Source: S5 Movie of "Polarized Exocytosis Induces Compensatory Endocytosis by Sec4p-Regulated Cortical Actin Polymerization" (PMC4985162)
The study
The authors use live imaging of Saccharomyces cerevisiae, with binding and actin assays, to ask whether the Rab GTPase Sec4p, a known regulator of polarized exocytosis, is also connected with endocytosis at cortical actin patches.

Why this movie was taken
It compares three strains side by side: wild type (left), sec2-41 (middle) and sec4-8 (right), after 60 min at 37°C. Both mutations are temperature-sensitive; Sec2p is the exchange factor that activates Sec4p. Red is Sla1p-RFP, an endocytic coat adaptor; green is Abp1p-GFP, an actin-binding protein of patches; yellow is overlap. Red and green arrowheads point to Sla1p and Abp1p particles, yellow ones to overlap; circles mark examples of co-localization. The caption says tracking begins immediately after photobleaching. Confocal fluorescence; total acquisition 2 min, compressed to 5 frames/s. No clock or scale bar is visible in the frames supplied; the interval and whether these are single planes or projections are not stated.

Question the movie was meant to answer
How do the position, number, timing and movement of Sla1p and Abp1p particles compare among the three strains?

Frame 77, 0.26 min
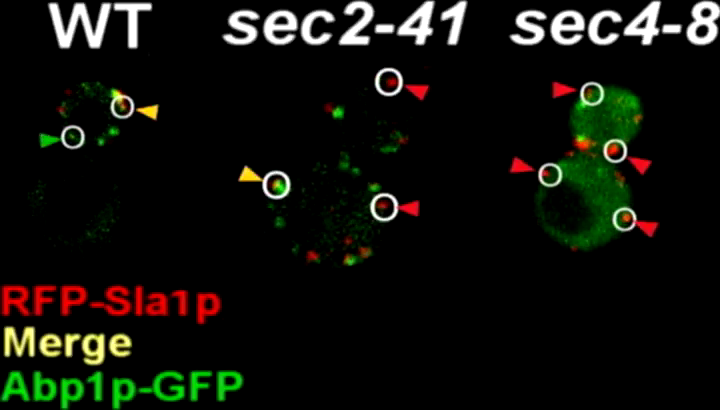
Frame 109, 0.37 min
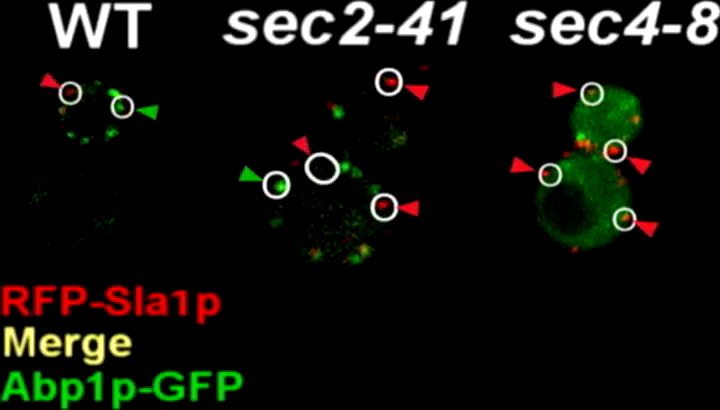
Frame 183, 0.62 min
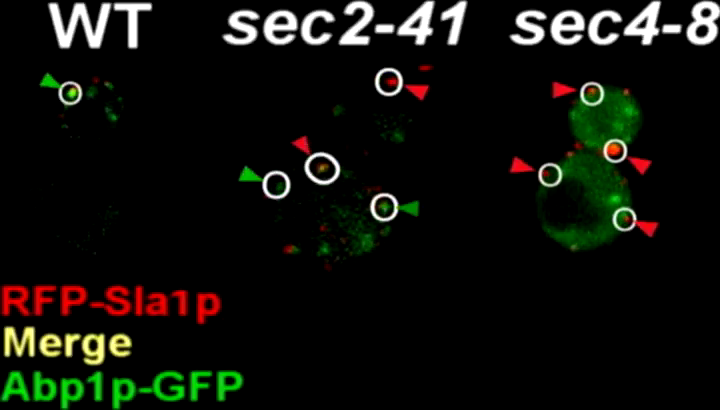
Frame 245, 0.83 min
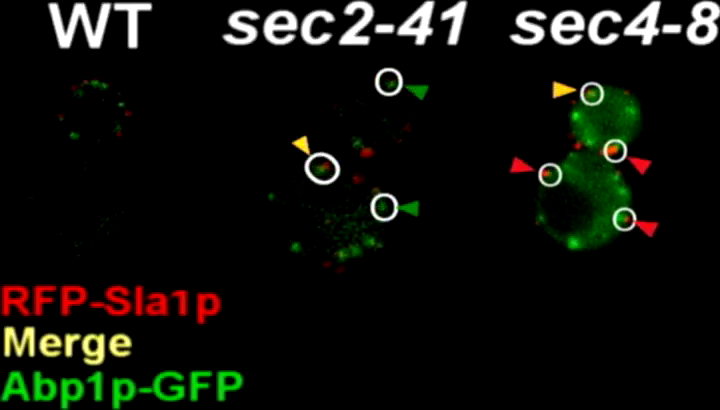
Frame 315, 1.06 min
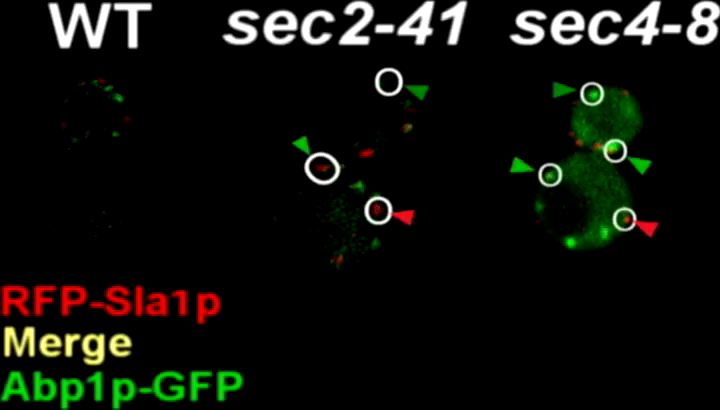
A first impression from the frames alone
Abp1p comes and goes at sec4-8 coats that keep their Sla1p. Seen: the bud coat gains Abp1p near 0.51-0.58 min and loses it while Sla1p stays. The mother coat gains it on its cytoplasmic side near 0.73-0.83 min and it fades, again leaving Sla1p. Both later lose Sla1p under stronger Abp1p. Inference: actin may make failed or partial attempts before a successful one, implying a threshold for coat release that Sec4p or delivered cargo or lipid helps reach. The mother Sla1p dims near 0.5 min, so coat identity is not continuous beyond doubt, and passing patches could mimic failed attempts.

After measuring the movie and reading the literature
Brief actin flashes beside lingering yeast endocytic coats
In one sec4-8 mutant yeast cell, actin flashed once beside 2 of 4 marked endocytic coats while coat signal remained, but the movie cannot tell failed attempts by one coat from neighbouring coats or passing actin.

First, what could not be tested: no other movie of this paper shows Sla1p with Abp1p in a mutant, one cell per strain is available, and there is no marker of invagination or of Las17p. The failed-attempt idea, and any threshold that Sec4p helps to reach, therefore remains untested.

Yeast endocytic sites normally collect Sla1p, gain a burst of Abp1p-marked actin, and lose both as the vesicle moves in. In the single sec4-8 cell, 2 of 4 circled coats show an early Abp1p pulse with Sla1p signal left behind. At the bud coat Abp1p peaks at 32-34 s and is gone by 37 s; at the mother coat it peaks at 45.5 s and fades by 52 s. Each stands about 50 grey levels above its surroundings over several real exposures of about 1.25 s. Drift and bleaching do not explain them. Sla1p is lost later with Abp1p present, though not clearly stronger Abp1p at the mother coat.

Whether the same coat stayed is unclear. In the bud, the red lobe beside the actin disappears as Abp1p leaves and the centroid steps 2.7 px. In the mother, red is stretched or double before the pulse, low during it and brighter after. This suggests neighbouring or successive coats. Against that, un-pulsed controls step as far (up to 2.8-3.0 px), bud red returns to its earlier place, mother red ends between its two fitted parts, its dip also happens without a pulse, and Abp1p does not move cleanly inward.

Chance differs by coat. Equal pulses occur at 1.6% of 64 cortical positions in the bud window but 21.5% of 65 in the mother window, so the mother pulse could be passing actin. One of 4 sec2-41 circles also has two early Abp1p peaks, there with two red lobes, so the pattern is not special to sec4-8.

I favour neighbouring or successive sites (about 50%), then passing actin (25%) and failed attempts at one coat (22%), with artefact unlikely (3%).

The paper reports delayed, prolonged Abp1p and comets in sec4-8, and its Fig 2A kymograph shows broken Abp1p before the lasting band, without discussing a pulse in the passages read. The nearest known result is PMC5559269: 32 of 304 static Sla1p patches in another mutant briefly overlapped actin tails and stayed, perhaps by chance. What is left as new is a similar event at two coats in one sec4-8 cell, where the coats later complete.

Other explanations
1. Partial or failed actin attempts at one persistent coat, about 22%.
For: Abp1 starts within about 2-3 px of red; an equal pulse is rare at bud-window control positions (1 of 64); red returns to place in the bud.
Against: only 2 of 4 coats in 1 cell; 1 of 4 sec2-41 circles also has early peaks, so it is not special to sec4-8; red shifts or dips at both pulses. A threshold for coat release, or help from Sec4p, cargo or lipid, is untested.

2. A passing or out-of-plane Abp1 patch or small comet, about 25% (likelier for the mother coat).
For: 21.5% of control positions show an equal pulse in the mother's window; comets in 31% of sec4-8 cells; documented transient actin overlap with static Sla1 patches elsewhere.
Against: onset near red; rare in the bud window.

3. Bleaching, drift, crosstalk or codec, about 3%: pulses are local, span several exposures and reverse. If colours were exposed one after the other, small colour offsets are unsafe.

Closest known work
Nearest: PMC5559269 (opened, passages). In a sla1-SH3 pan1-PRD mutant, 32 of 304 static Sla1 patches in 30 cells briefly overlapped actin comet tails in 3 min and stayed put, perhaps by chance. Same: transient actin with Sla1 remaining. Differs: that mutant's coats are permanently stalled and its actin comes from tails. It also ties actin onset to a WASP/WIP threshold. Left as new: only that a similar pulse is seen at 2 of 4 coats in one sec4-8 cell, and that these coats later lose Sla1.

PMC4985162 (source, opened): same strain and markers; delayed and, in one kymograph, broken Abp1p; no pulse-and-persist claim.

PMC11185954 (opened, passages): myosin-I mutants, Sla1 and Abp1 stay at the membrane as failed events. Differs: no off-and-on Abp1 in the passages read.

PMC13715591 (opened, passages): Ldb17 flickers at long-lived patches in sla1 SH3 mutants. Differs: Ldb17, not Abp1.

PMC6908435 (keyword search only, no match).

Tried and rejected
- Two-Gaussian fits as proof of two sites: rejected; the un-pulsed sec2-41 control also prefers two, and several mother fits place the second spot at the circle's edge.
- Centroid steps as proof of coat replacement: not decisive; control maxima reach 2.8-3.0 px.
- Polar cortex map: script failed on undefined outline positions, replaced by disc traces.
- Drift as the cause: outline shows no matching step.
- sec4-8 specificity: fails, 2 of 4 sec4-8 against 1 of 4 sec2-41 circles.
- Wild type as a negative control: uninformative, coats are short-lived in view and the cell bleaches strongly.

